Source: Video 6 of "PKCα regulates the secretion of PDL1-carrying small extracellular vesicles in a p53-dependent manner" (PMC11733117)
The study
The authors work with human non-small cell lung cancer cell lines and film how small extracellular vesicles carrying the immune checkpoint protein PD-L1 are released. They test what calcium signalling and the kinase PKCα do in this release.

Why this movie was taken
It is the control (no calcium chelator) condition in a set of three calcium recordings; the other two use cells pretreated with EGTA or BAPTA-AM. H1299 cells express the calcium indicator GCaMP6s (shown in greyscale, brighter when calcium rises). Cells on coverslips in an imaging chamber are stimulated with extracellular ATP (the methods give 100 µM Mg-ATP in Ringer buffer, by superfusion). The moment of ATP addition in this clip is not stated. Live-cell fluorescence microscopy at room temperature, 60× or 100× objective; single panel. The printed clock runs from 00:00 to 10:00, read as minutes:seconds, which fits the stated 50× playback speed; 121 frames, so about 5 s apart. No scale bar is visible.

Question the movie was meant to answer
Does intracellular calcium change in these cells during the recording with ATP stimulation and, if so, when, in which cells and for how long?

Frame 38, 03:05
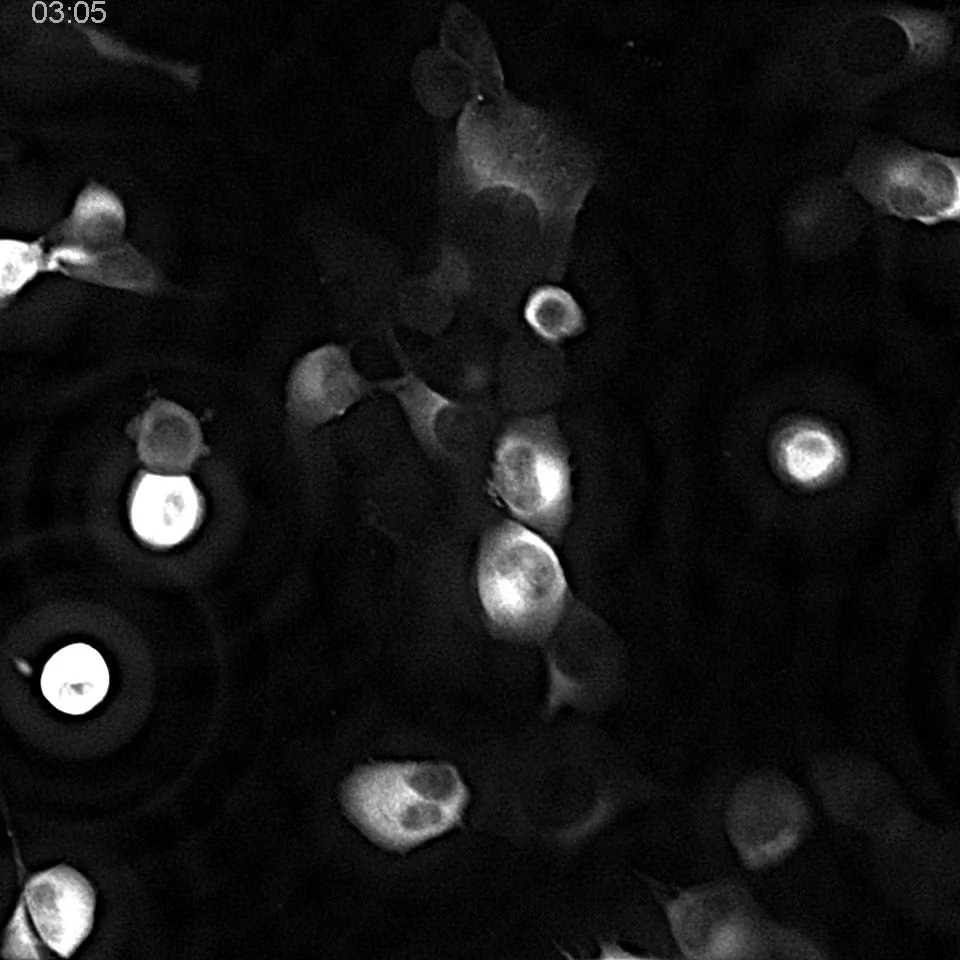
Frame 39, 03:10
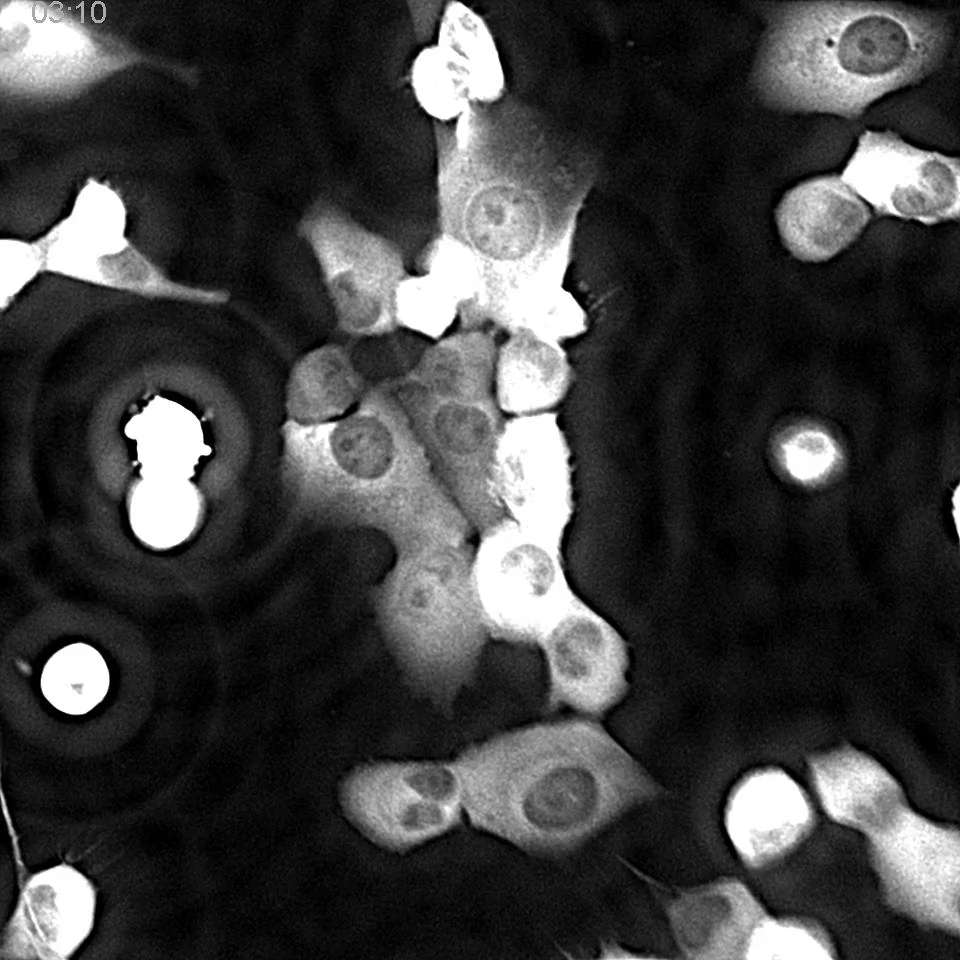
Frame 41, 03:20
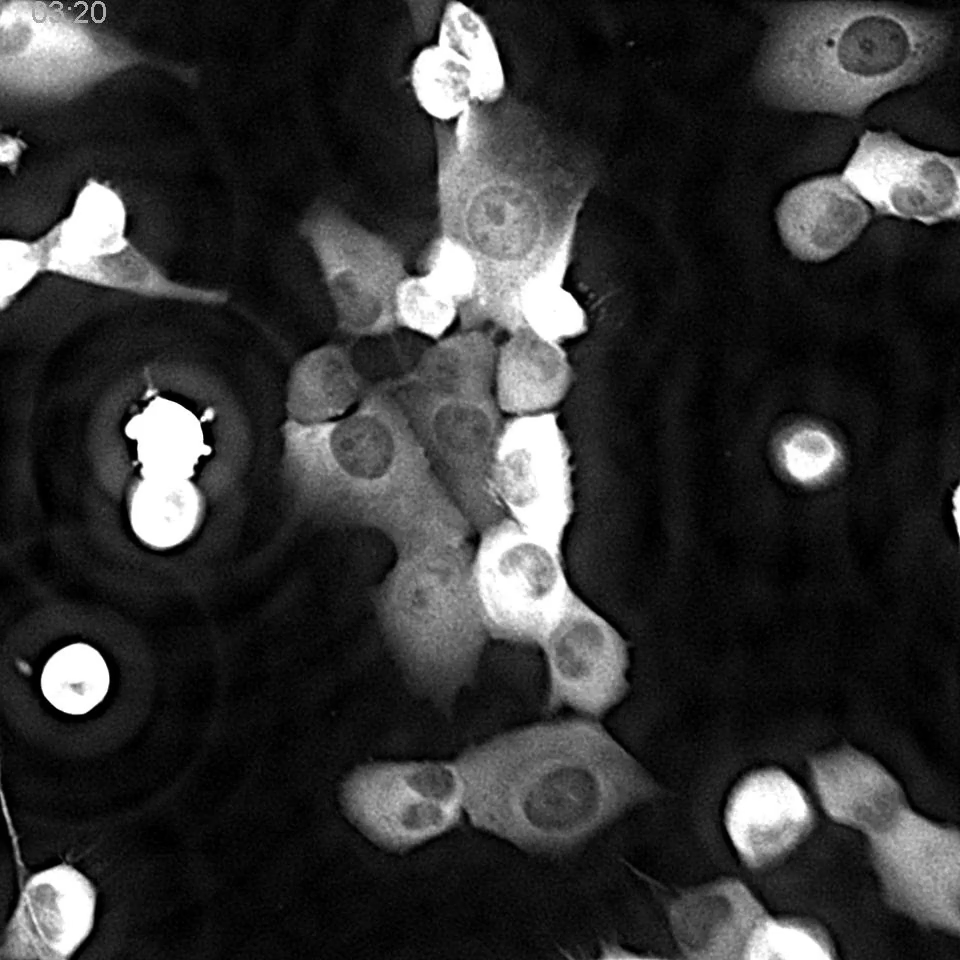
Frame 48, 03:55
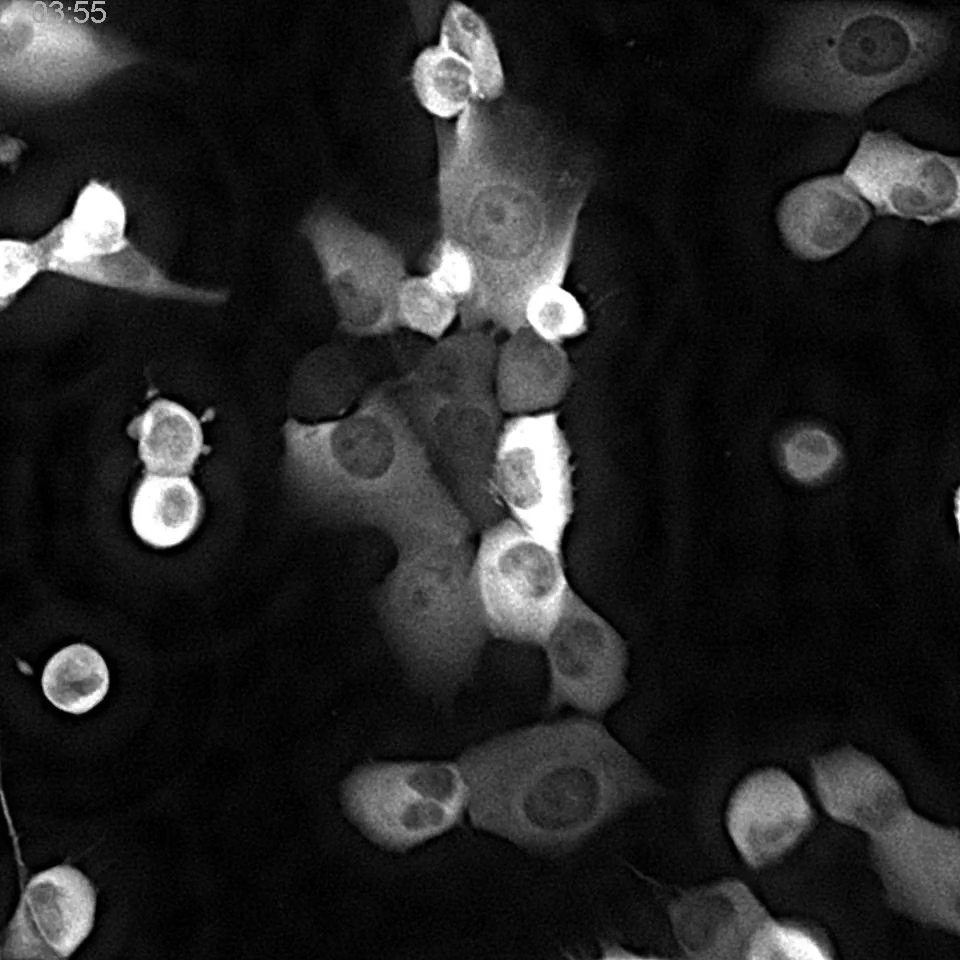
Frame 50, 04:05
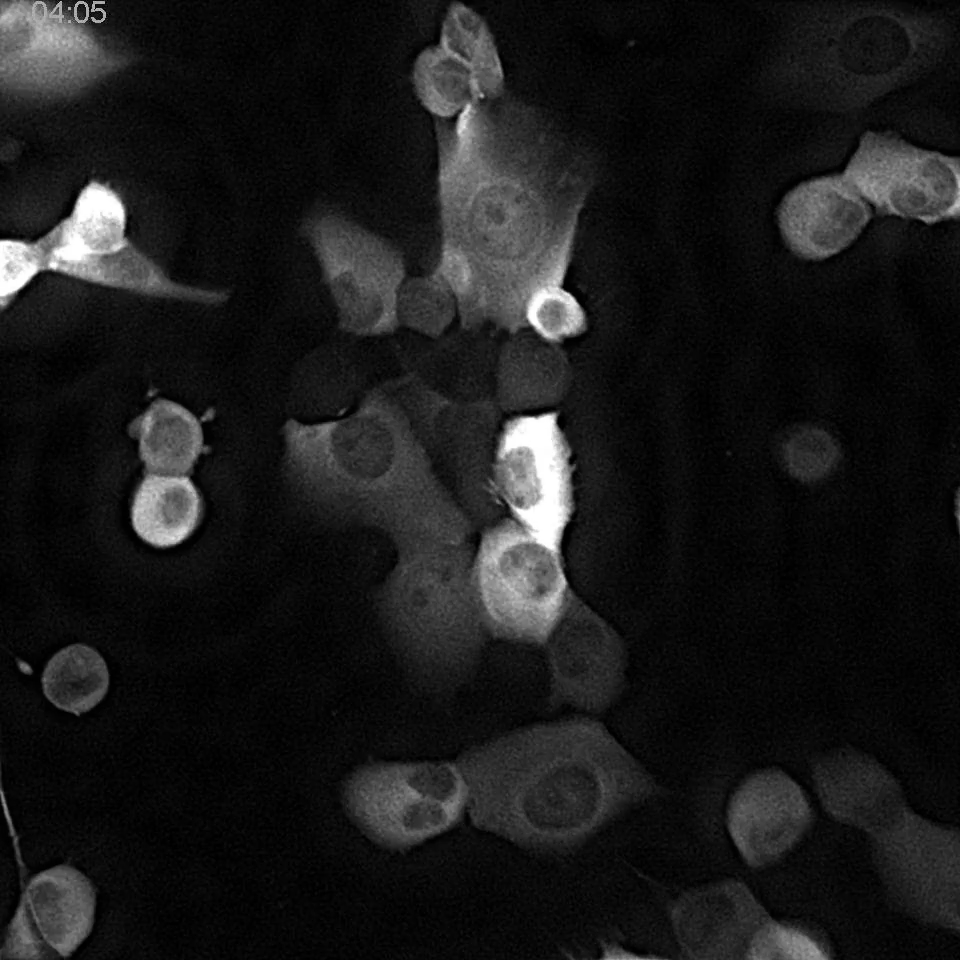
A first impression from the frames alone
Shared calcium rises repeat after about 70 s and 85 s, then weaken and fall out of step. Seen: onset at 03:05-03:10, a second rise at 04:10-04:25, a weaker third near 05:40, then a dip near 06:50-07:05 that recovers only in some cells. Isolated cells take part, and the touching pair's upper cell stays low and steady through the third rise, so a lamp change is unlikely. Inference: similar intrinsic IP3/store cycles started together and drifting apart, pulsing ATP delivery, or ATP released by the cells. For the study, PKCα would receive repeated calcium pulses rather than one step. Repetitive ATP responses are known in other cells; shared timing across cells without contact is the less expected part.

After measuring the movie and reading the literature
ATP calcium signal dips and returns field-wide
In one recording, ATP raised calcium in all 30 measured spots in lung cancer cells; in 28 of them the signal then clearly fell and returned at almost the same moment about 65 s later, and roughly half repeated this more weakly about 83 s after that, but whether uneven ATP delivery or the cells themselves set this timing was not tested.

The cause of the shared timing is untested: no tracer, delivery log or flow-stop exists, and my background test for ATP leaving and returning failed because of clipping. What follows about cause is inference from one recording.

Seen: ATP raises calcium at about 03:05 in 30 of 30 measured ROIs. A falling plateau lasts about 45 s, collapses at 04:00-04:10 and returns within about one to three frames. In a wide search the deepest notch lies at frames 49-51 in 29 of 29 ROIs other than one cell that drops and stays low; 28 exceed 20% of the plateau, against 1 and 3 in control windows. A second notch near 05:30 is weaker: 15 of 29 exceed 15%, against 5 and 5 in controls. The half-rises are about 65 s and 83 s apart. Later common dips are weak, and loss of step is partial. The first reader's observation is confirmed, with the third rise narrowed to about half the ROIs.

It is calcium, not illumination: one cell stays flat while its neighbours rise up to five-fold, and all 13 unclipped ROIs show the first notch.

The timing is tight. Half-time spread is 1.9, 3.1 and 3.4 s, where independent cycles with 10% variability would give about 7 and 11 s. The first fall hardly follows each cell's onset (slope 0.18, interval -0.27 to 0.78). Two cells without visible contact take part. I infer an outside driver, most likely uneven ATP supply (about 55%). The setup uses superfusion with vacuum aspiration, the sister movies contain unexplained common steps, and time-varying ATP can drive cell calcium.

Measurements that speak against or do not decide: notches weaken and intervals lengthen, as a damped intrinsic response would (about 28%); second- and third-rise slopes on onset fit either view; cell-specific delays persist; 11 of 29 ROIs have their second-deepest notch later, at scattered times; the flat cell ignores a supposed return of ATP; and no flow front is seen. Bath-borne coupling is possible (about 15%).

The EGTA and BAPTA movies cannot replicate it, because chelation leaves almost no response. The paper shows this field only at 0 s and 10 s and plots no trace; Fig. 4 and both supplements add no calcium data. Repeated rises to 100 uM ATP are known in HeLa and HEK293; what remains new is the shared timing in H1299, which may be a delivery effect. If it also occurred in the secretion recordings (not tested), the 180 s fusion counts would span both notches.

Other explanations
1. Intrinsic store cycle or two-phase response started together, then drifting apart (about 28%). For: lengthening, decay, 11 of 29 ROIs whose second-deepest notch comes later at scattered times, 100 uM ATP oscillations in HeLa and HEK293. Against: first-fall slope on onset excludes 1, with the caveat above; timing tighter than published HEK293 spiking, where mean intervals vary widely between cells. Not excluded: a deterministic response in a clonal line could be this uniform.
2. Released ATP or another factor coupling cells through the bath, or stretch from a falling liquid level (about 15%). For: two untouched cells take part; stopped inflow with continued vacuum outflow raises calcium and releases ATP in urothelial cells. Against: no spatial order; the first event is a fall; superfusion should dilute released ATP. Untested.
3. Lamp, exposure or focus change (about 2%). Against: pairU is flat while others rise 1.06-5.6-fold; at frame 51 some cells still fall while others rise (a check picture). The lamp control is one cell.
4. Saturation or display scaling. Rejected: all 13 ROIs without clipped pixels show the first notch.
5. Gap-junction coupling alone. Rejected for the two cells without visible contact.

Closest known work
Nearest: PMC4580325 (opened at matching passages). 100 uM ATP for 2 min gives several calcium peaks in densely seeded HeLa and HEK293. Same: dose and repeated rises in clonal lines. What is left as new: H1299 cells, and near-simultaneous notches including two cells without contact; the passages read do not address shared timing.
PMC6190056 (opened): time-varying ATP drives HUVEC calcium at the delivery frequency; cites rapid ATP switching on HEK293. Same: the proposed driven mechanism. Differs: controlled delivery.
PMC3009597 (opened): carbachol pulses phase-lock HEK293 calcium. Differs: agonist and deliberate pulsing.
PMC12373179 (opened): HEK293 IP3 spiking with large cell-to-cell interval variability; a contrast.
PMC10754692 (abstract opening only): intervals lengthen after stimulation, which fits the intrinsic rival.
PMC7886682 (opened): stopped inflow with vacuum outflow evokes calcium rises and ATP release. Differs: urothelial cells.
No H1299 ATP-calcium time course was found in two searches.

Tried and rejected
- First ROI set was displaced by the sheet's label strip; redone.
- Fixed search windows could have forced tight timing. A wide search kept the first notch (29 of 29) but narrowed the second (18 of 29 as second-deepest; 15 of 29 over 15%).
- Background-step test for ATP leaving and returning: dominated by clipping and scattered light, decides nothing.
- Onset-locked or clock-locked: first fall favours a shared clock; second and third rises do not decide.
- Flow front: no event time correlates with x or y (all p > 0.06).
- Lamp flicker: pairU's jitter does not rise after ATP (0.014 to 0.010) while the other seven ROIs tested rise about 3-14-fold.
- Late troughs in the fixed window 97-108 were spread like chance, although the population trace exceeds shuffled data; late synchrony is weak.
- Movies 1-5 (pHluorin fusion) not opened: no calcium reporter.

